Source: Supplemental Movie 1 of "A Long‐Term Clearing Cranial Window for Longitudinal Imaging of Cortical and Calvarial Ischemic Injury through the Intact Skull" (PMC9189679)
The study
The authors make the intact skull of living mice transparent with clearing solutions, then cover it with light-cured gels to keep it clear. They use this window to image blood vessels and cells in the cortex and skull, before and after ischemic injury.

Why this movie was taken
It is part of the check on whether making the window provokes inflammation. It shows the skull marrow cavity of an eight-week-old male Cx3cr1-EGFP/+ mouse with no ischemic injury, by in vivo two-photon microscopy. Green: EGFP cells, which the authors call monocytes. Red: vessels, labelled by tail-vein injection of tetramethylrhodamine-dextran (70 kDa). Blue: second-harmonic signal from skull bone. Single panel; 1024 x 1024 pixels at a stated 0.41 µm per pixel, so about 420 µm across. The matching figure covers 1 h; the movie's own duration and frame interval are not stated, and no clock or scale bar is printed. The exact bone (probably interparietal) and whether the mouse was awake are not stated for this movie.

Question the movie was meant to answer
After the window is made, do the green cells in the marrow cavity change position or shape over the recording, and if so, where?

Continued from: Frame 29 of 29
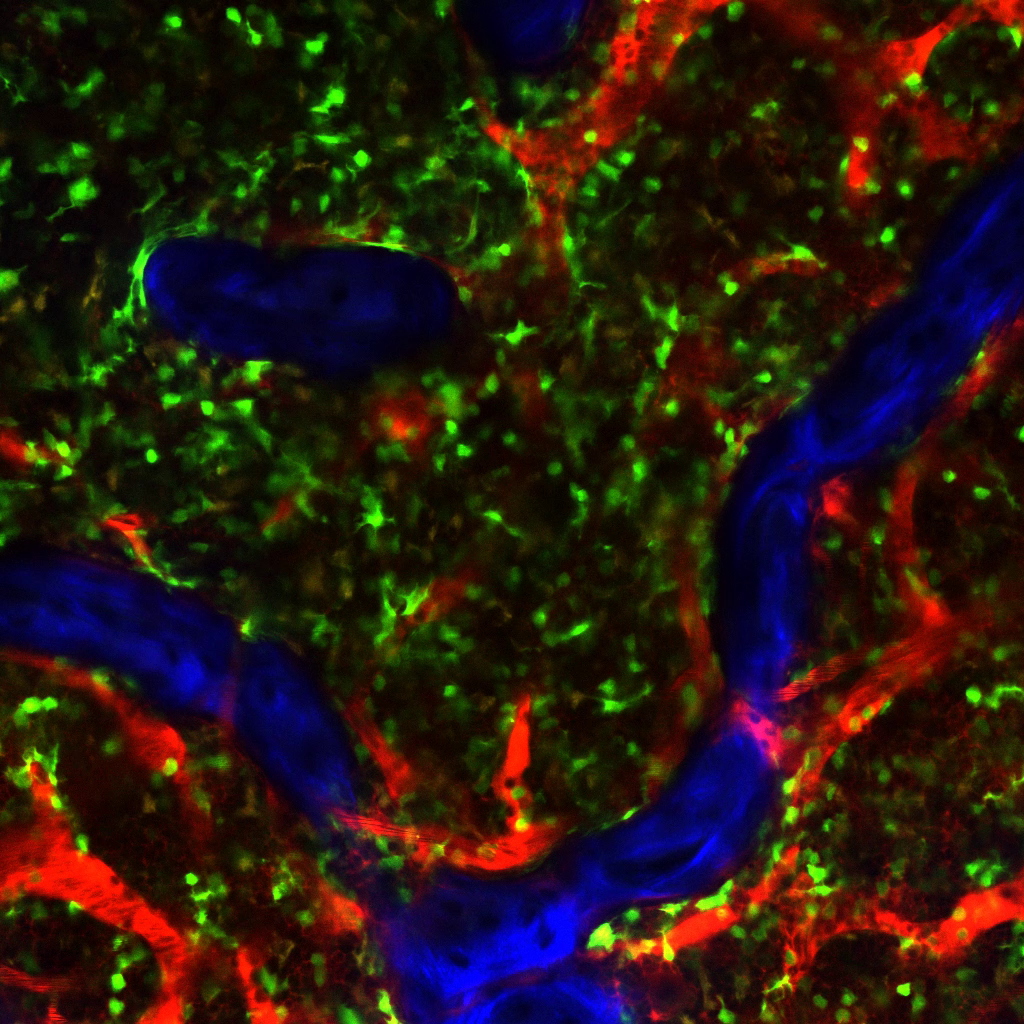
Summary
Skull marrow stores blood-forming cells around thin-walled sinusoids that exchange cells with the blood, and Cx3cr1-EGFP marks its monocytes and related macrophage-like cells. Two populations behaved differently here (times are frame numbers, since no interval is given). Most EGFP cells in the marrow held station from frame 1 to 29: star-shaped cells kept their processes and cells wrapping the bony island stayed attached, as expected of resident macrophages or dendritic cells. A few round marrow cells dimmed or appeared (one beside the main strut's vessel patch, 11–12), through movement or small focus changes. Bone and marrow stayed aligned to well under a micrometre.

Cells at vessels turned over more. Between the first and last frames the local pattern changed clearly around about 18% of EGFP spots in vessels but 4% in marrow, though passing blood adds to the vessel figure. In the broad sinusoid below the left strut, a probable monocyte advanced about 30 µm by frame 13 and was gone by frame 15. The bright cell at the upper sinusoid's fork crept about 7 µm over the movie, probably adherent, and a dimmer cell crossed that fork (9–17). Late in the movie, EGFP cells arrived in the vessel behind the main strut (24–29) and beside the left strut (26–29). Blood-cell crowding varied throughout, most clearly in the upright vessel, which was mottled until frame 10, filled with dextran over frames 11–13 and was nearly uniform from 16.

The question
Most EGFP cells do not visibly change position or shape. Branched and bone-wrapping cells match between frames 1 and 29. Changes are local and mainly in vessels: the crawler below the left strut (1–14), two bright cells lost beside the lower strut (by 4 and by 21), the two cells at the upper fork, an EGFP cell shifting about 5 µm into the upright vessel's narrow part (14–16), and cells moving about 10 µm behind the main strut (26–29). The round cell beside the left strut at the end lies more than 50 µm from where the crawler was lost, so it is probably another cell.

The movie answers the movement question clearly for most cells, but only partly for round ones, because of focus and sampling. It cannot alone exclude inflammation: it has no untreated control, earlier baseline or later time point.

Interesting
1. The upright vessel fills with dextran as its blood-cell shadows disappear (11–16), while a round shadow stays fixed in its narrow part (11–29) and an EGFP cell then moves in beside it (14–16). A lodged cell may be blocking blood cells, or plasma may be entering without them; a tissue pillar is also possible. The filling precedes the EGFP cell's move, so that move did not start it. The change is clear, the cause uncertain. Label red cells, platelets and neutrophils, and measure flow with line scans.

2. Intravascular EGFP cells move at very different rates: one averages nearly 5 µm per frame while crawling (9–14), the cell at the fork about 0.25 µm per frame. They could be patrolling and nearly arrested monocytes, or cells meeting different flow or endothelial adhesion. If the movie spans the figure's hour, even the crawler makes only about 2 µm per minute, below the 9–17 reported for patrolling in kidney and skin vessels (PMC5742122), though sparse sampling misses detours. Confidence is moderate for adhesion, low for cell type. Image volumes faster with Ly6C labelling, then block LFA-1, which in other tissues detaches patrolling monocytes (PMC5742122).

3. EGFP cells hug one end and one edge of the bony island, but much less of the rest. They could be bone-surface macrophages or osteoclast precursors marking a remodelling site, or cells following an adjacent vessel. The asymmetry is clear in this plane, its meaning speculative. Image in depth, stain for F4/80, CD169 and cathepsin K, and follow the bone edge over days.

